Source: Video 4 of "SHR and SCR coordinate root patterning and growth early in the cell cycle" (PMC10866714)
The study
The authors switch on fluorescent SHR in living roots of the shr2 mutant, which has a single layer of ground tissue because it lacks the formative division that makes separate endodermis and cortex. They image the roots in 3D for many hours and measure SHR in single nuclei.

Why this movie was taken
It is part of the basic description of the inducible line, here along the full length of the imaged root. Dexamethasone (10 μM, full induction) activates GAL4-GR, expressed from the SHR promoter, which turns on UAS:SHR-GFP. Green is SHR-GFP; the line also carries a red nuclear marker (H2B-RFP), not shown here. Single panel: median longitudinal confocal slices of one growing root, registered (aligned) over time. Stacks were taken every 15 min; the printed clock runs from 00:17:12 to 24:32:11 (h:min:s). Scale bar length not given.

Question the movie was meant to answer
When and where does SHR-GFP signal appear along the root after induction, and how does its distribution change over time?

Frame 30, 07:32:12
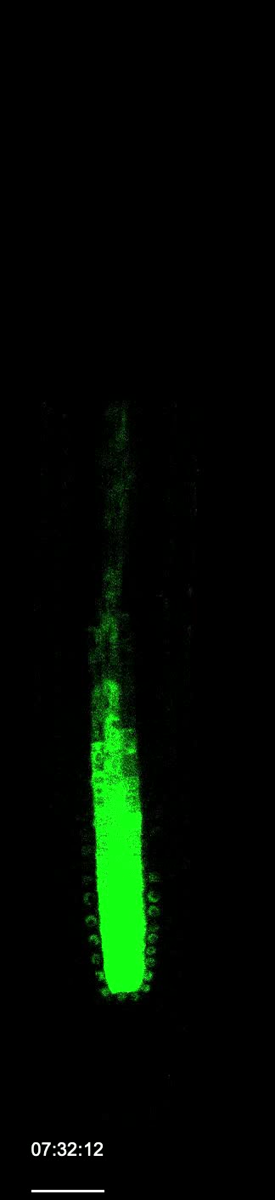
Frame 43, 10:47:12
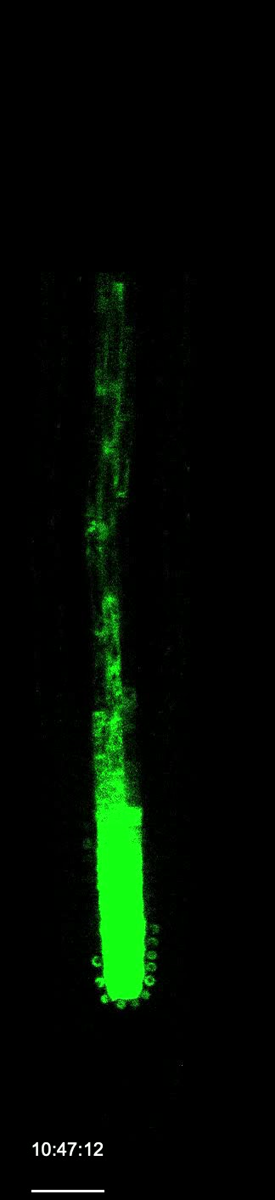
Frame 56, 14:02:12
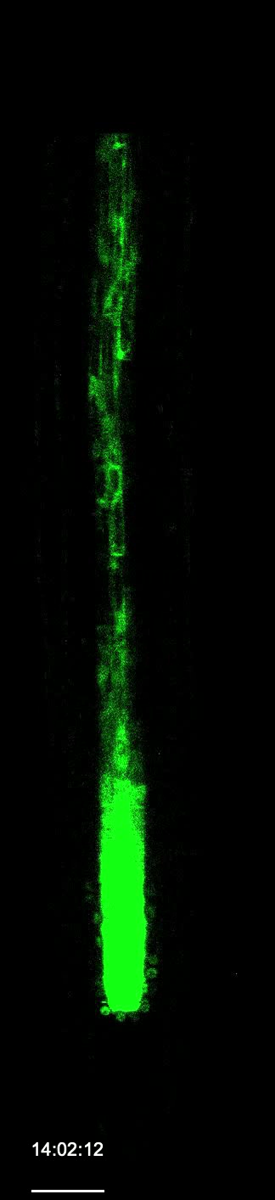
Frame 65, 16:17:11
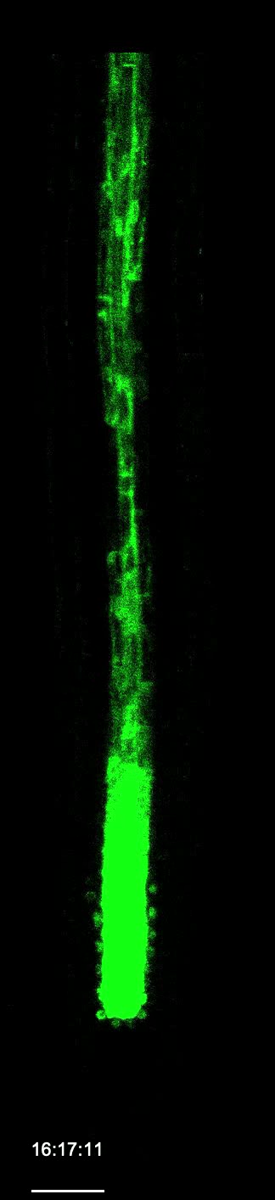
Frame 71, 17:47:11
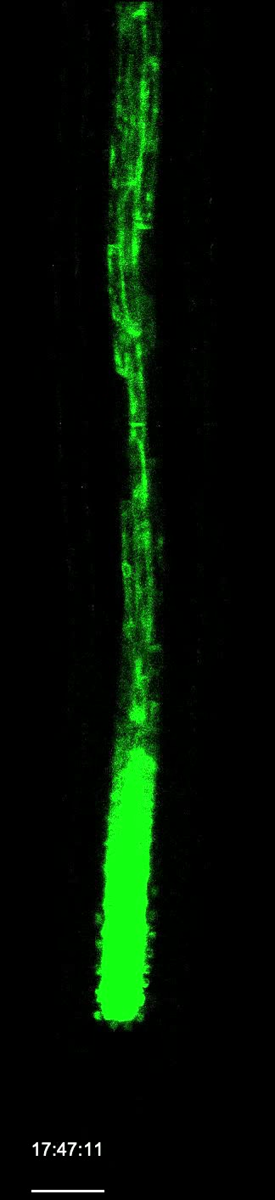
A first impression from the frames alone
Ground tissue nuclei lose SHR first where they hold least of it, and last beside the niche where they hold most. Seen: loading is strongest rootward (frames 17-31), but nuclei fade shootward first (about frames 34-37), then a few cells above the niche, and beside the niche only by frames 58-59. My earlier comparison with H2B-RFP in the matching root tied many of these losses to formative divisions up to 13:47. A simple 'more SHR, earlier division' rule predicts the opposite order. Inference: a low SHR dose may suffice, with timing set by local cell-cycle length or by cycle phase when SHR arrives; niche-proximal cells probably cycle more slowly. Shootward fading includes some focal drift, so the order is firmer than the exact times.

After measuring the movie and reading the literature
Root-tip cells lose SHR when they divide
In one mutant root with SHR switched on, cells farther from the stem-cell niche tended to divide, and so blank out SHR, somewhat earlier than those nearer it, but the order did not follow how much SHR they held, and the paper's supplement already plots the late division beside the niche.

The first reader claimed that ground tissue nuclei holding least SHR lose it first, and those by the niche, holding most, lose it last. The dose half does not hold and the position half is weak.

When SHR is switched on in a shr2 root it moves from the stele into the single ground tissue layer. Kymographs and tracking gave 15 usable nuclei in one root, going dark between frames 35 and 58. Shootward cells went first in 34 of 48 within-file pairs, two-sided p = 0.049. The trend slips to p = 0.077 without two anticlinal divisions and to p = 0.31 on the 12 losses the H2B movie covers. On each flank some cell breaks the order. The nuclei actually touching the niche are still loaded at frame 94. In a second root, 12 tracks lean the same way (20 of 31 pairs) without significance, p = 0.26.

Amount of SHR did not predict the order: the less-loaded cell went first in 19 of 48 pairs. At fixed position more SHR went with earlier loss in the main root (p = 0.058), but not in the second (p = 0.74). So the reader's rejection of 'more SHR, earlier division' is not established.

What is firm is what a loss is. All 12 losses inside the H2B movie come with condensed or splitting chromatin, one of them dim. Nine splits are periclinal, the formative kind, two anticlinal, one unresolved. Focal drift is therefore minor. Three losses fall after that movie ends.

The best account is that nuclei blank at division, and division is late next to the niche. Why it is late is untested here: no cell cycle phase or birth time was measured. Wild-type roots do cycle slowly there, 58.6 h for initials and 27.3 h one cell up, then nearly flat (PMC6446972).

The source paper has the core. Its Supplementary Methods say position-1 cells 'divided later and at a lower frequency', and Supplementary Fig. 2a,b plots it over eight roots, with cells 2-5 nearly flat. Fig. 1d and Extended Data Fig. 1 show SHR by position and its loss at division. Fig. 3, Extended Data Fig. 6 and the text argue that a low level early in the cycle is enough, and Extended Data Fig. 5 that the level just before division is not critical.

In the parts I read, only SHR amount against division time at fixed position is unplotted, and these movies do not settle it.

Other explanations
1. Focal drift explains the shootward fading: about 5%. For: R112 dims in H2B too. Against: 12 of 12 testable losses show mitosis.
2. More SHR, earlier division, at a given position: about 15%, not excluded. For: partial rho -0.54, p = 0.058 in the main root. Against: +0.12, p = 0.74 in Video 2. So the first reader's rejection of this rule is not established: position and load are confounded.
3. More SHR delays division: about 5%. Main root points the other way (19 v. 29); Video 2 leans this way, 18 v. 13, not significant.
4. No real position order among cells 2 and up, only cycle-phase scatter: about 25% as a refinement of the best explanation. Supp. Fig. 2a is nearly flat from cell 2 to 5; the two-sided p here is marginal.
5. Bleaching or saturation: under 3%. Losses are abrupt, neighbours hold or gain signal, daughters regain it; the stele is saturated but strip means are mostly under about 106/255, and H2B mean rises over time.
6. All losses are formative: wrong for 2 of 12 (L94, R112).

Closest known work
PMC10866714 (source, opened): same line and induction; already reports late, infrequent division beside the QC, SHR by position, low threshold and early-cycle window. Left over: only the explicit comparison of SHR amount with division time, which came out non-significant and inconsistent here.
PMC6446972 (Rahni and Birnbaum 2019, passages opened): nearest outside paper; wild-type roots, median cycle 58.6 h at initials, 27.3 h at position 2, flat after position 3. Same slow-near-niche rule; no SHR measured, not shr2.
PMC3841101 (abstract only): RBR-SCR enforces QC quiescence; background. Cruz-Ramirez 2012: not opened, known only as cited in the review file for the drop at mitosis.

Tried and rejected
Clean shoot-to-root wave: broken on both flanks. Least SHR first: 19 v. 29 pairs. Focal drift as main cause: 12 of 12 testable losses are mitoses. 'Niche cells lose it by 58-59': corner nuclei still loaded at frame 94. Position trend as independently replicated: p = 0.26 in Video 2, so my earlier wording that Video 2 'repeats' it is withdrawn. First-pass correlations with a wandering track included (16 tracks, pooled pos-loss rho -0.38, p = 0.14) were superseded after dropping R133.

